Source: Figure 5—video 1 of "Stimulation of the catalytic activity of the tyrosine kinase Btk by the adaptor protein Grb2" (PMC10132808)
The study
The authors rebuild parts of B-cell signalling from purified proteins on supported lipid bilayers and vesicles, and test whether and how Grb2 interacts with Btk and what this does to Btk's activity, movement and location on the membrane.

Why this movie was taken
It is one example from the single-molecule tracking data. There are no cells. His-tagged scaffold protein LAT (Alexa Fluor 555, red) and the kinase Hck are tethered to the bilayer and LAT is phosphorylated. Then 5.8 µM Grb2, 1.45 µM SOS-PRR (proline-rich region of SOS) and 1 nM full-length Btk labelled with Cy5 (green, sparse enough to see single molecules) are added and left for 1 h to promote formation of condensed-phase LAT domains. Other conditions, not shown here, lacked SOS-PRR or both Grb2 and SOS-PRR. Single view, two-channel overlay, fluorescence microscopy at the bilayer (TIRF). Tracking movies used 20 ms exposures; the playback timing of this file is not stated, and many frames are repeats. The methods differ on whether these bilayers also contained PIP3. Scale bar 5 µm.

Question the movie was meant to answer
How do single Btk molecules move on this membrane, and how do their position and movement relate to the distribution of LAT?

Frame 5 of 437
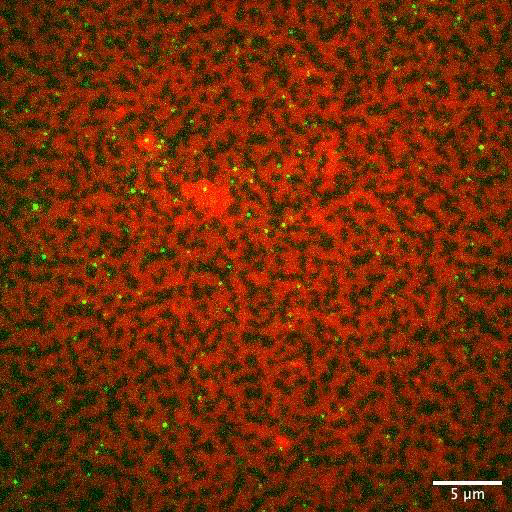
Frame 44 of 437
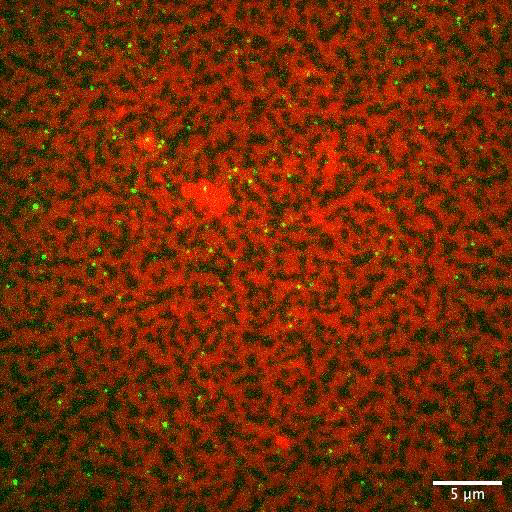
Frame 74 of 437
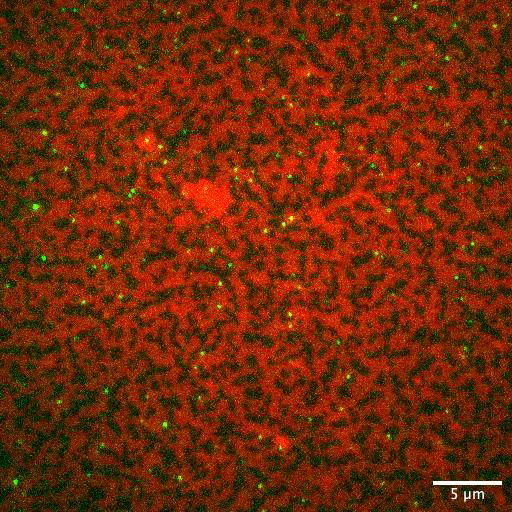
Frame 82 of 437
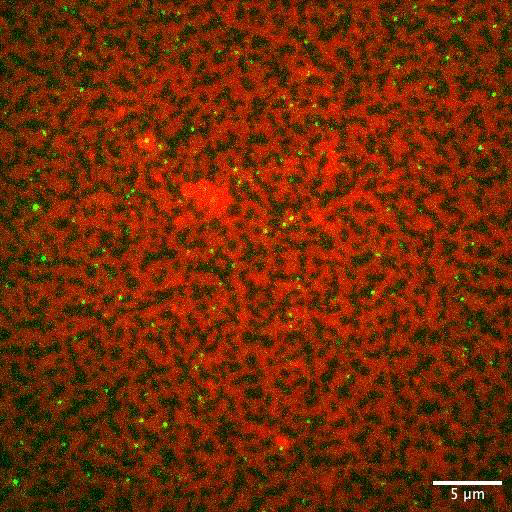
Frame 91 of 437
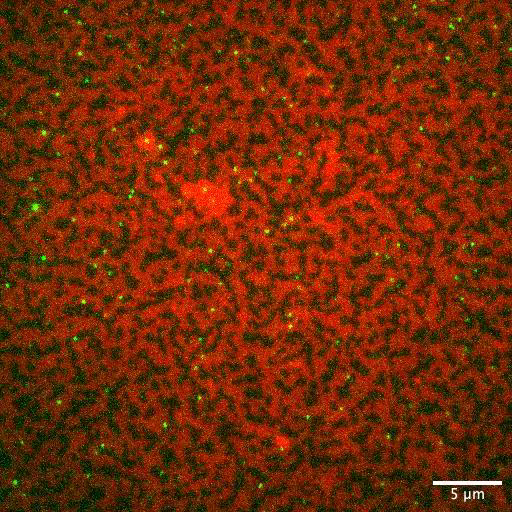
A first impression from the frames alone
Mobile Btk almost never appears on dense LAT, so condensates may be barriers or instant traps. Seen and measured in the notes: steps above 0.2 µm are about 2% on richer LAT and about a quarter on poorer LAT. Only about 6% of mobile tracks lie on the richer half, against about half when the LAT map is displaced. Slower diffusion through LAT would still leave some visible motion there. Inference: mobile Btk is either sterically kept out of crosslinked LAT or captured as soon as it enters. The gaps would then act as channels that guide kinase search. Selection contributes, because classifying by mobility cannot tell exclusion from arrest.

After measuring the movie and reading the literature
Mobile Btk rarely enters dense LAT strands
In this artificial membrane, 111 of 119 fast-moving Btk tracks stay mainly in the gaps between dense LAT strands and enter the strands less than half as often as chance would give, while Btk on the strands barely moves; a sealed wall or an instant trap alone fits less well than a slow, hard-to-enter LAT phase, but the molecular cause is untested.

What is missing comes first. There is one field and one condition, with no inert tracer, no mutant Btk, no uncondensed LAT and possibly only a still picture of LAT. The movie cannot say why Btk behaves as it does.

What is seen is clear. Btk darts about in the dark gaps and sits almost still on the bright strands. Of 119 mobile tracks, 111 lie mainly on the LAT-poorer half; displaced maps put about half there. Large steps are 1.5% on richer and 33.8% on poorer membrane. This holds in each third of the movie, with other linking settings, and with spots equally detectable in both regions. The first reader's observation is confirmed.

Its interpretation, barrier or instant trap, is partly supported. Something does hinder entry: molecules moving in a gap step into richer LAT 9.6 times per 100 positions, against 23.0 +/- 2.5 on displaced maps, and the deficit holds at five cut-offs. Near strands they turn back and step away from LAT more than the control, and 80 of 80 scored returns are to the same gap. An instant trap would arrest about nine in ten molecules that began mobile; about one in three did. A sealed wall would give no captures; 28 were scored, though some are chance. A very slow phase that is hard to enter fits better than either extreme, but no single setting fits every measure. The reader dismissed slow diffusion because it should leave visible motion. Long tracks on LAT do creep, at about a hundredth of gap speed, too slowly to make large steps.

Three results went against my first reading. Counting returns does not show reflection, because displaced maps return as many. The gaps are not reliably separate corrals. Direct landing on LAT is suggested by 24 of 35 slow arrivals, but not by the later 12 of 20. Btk is nonetheless denser on LAT, 1.70 against 0.61 in the extreme quintiles, so low entry from gaps is not the whole account.

The source paper already gives the main point in this movie's title, "Btk does not diffuse freely within phases that are dense in LAT", and calls Btk trapped. Its plot pools the whole field. LAT itself is known to be very slow in its dense phase. An older T-cell paper on networks that exclude or trap molecules could not be opened. What remains as new is a modest measurement: hindered entry of gap Btk at the edge of condensed LAT in one field.

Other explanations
1. Sealed wall, with strand Btk from solution: about 15%. For: entry deficit, turning, 0 of 80 returns to another gap. Against: simulated walls give 0 captures and 0.00-0.01 arrest on LAT; real 28 captures and 0.25. But displaced maps also give captures (captured fraction 0.16), so some of the 28 are not true entries.
2. Instant irreversible trap: about 7%. Against: 88-95% of simulated mobile-born tracks arrest, real 35% (27 of 77 rounded). For: captured fraction does not exclude it (0.13 with the edge at 0.45, 0.62 at 0.55; real 0.25). A trap that acts only deep in the strand would be harder to exclude.
3. Selection by mobility: cannot be removed from the 111 of 119 figure. The entry test selects on the five earlier steps only and still shows the deficit.
4. Stuck Btk at defects as the main cause of the slow class: about 10%. For: the paper reports an immobile fraction in all samples and slow components without LAT. Against: 74% on richer LAT, displaced 50%. It does not explain gap confinement.
5. Detection, linking, drift or registration artefact: about 3%.
6. Uneven lipid or PIP3: about 5%, untestable here.

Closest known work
Nearest opened: PMC10132808 (source). Same movie; slow, trapped Btk in dense LAT. What is left as new: sorting tracks by local LAT, the entry deficit at strand edges, and a test of wall, trap and slow phase.
PMC2851620 (Douglass and Vale 2005; could NOT be opened): its title, seen in a reference list, says protein networks "exclude or trap signaling molecules in T cells". It is probably the closest idea and lowers novelty; details not checked.
PMC13597086 (opened by keyword): LAT moves about 1 µm²/s as monomer and <0.01 in the rich phase; about LAT, not a visiting kinase.
PMC4238058 (opened by keyword): nephrin clusters; states other proteins could be concentrated into or excluded from the dense phase. No visitor tracking in the passages read.
PMC13643308 (opened by keyword): BTK and PLCg1 with LAT; mentions phosphatase exclusion. No Btk tracking in the passages read.
PMC11089508 (opened by keyword): solid obstacles confine lipids.
PMC9181613 (opened by keyword): EGFR:Grb2 condensate; no tracking found.
PMC5799302 and PMC2714859 (abstract openings only): exclusion from, and trapping in, membrane domains in cells.

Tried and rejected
Withdrawn after the control: "most contacts turn back" (84 of 112) as evidence of reflection, since displaced maps give a similar or higher return share. Withdrawn: gaps as separate corrals, since this depends on the cut-off (377 pieces, largest 2.8% at rank 0.4; 74 pieces, largest 90% at 0.6). Guiding channels are equally unproven. Not used: three-state motion model with a 0.009 µm state; running-median switch counts (76 and 67), mostly at intermediate LAT; mobile MSD beyond about 16 images. The first simulation script stopped early and was replaced.

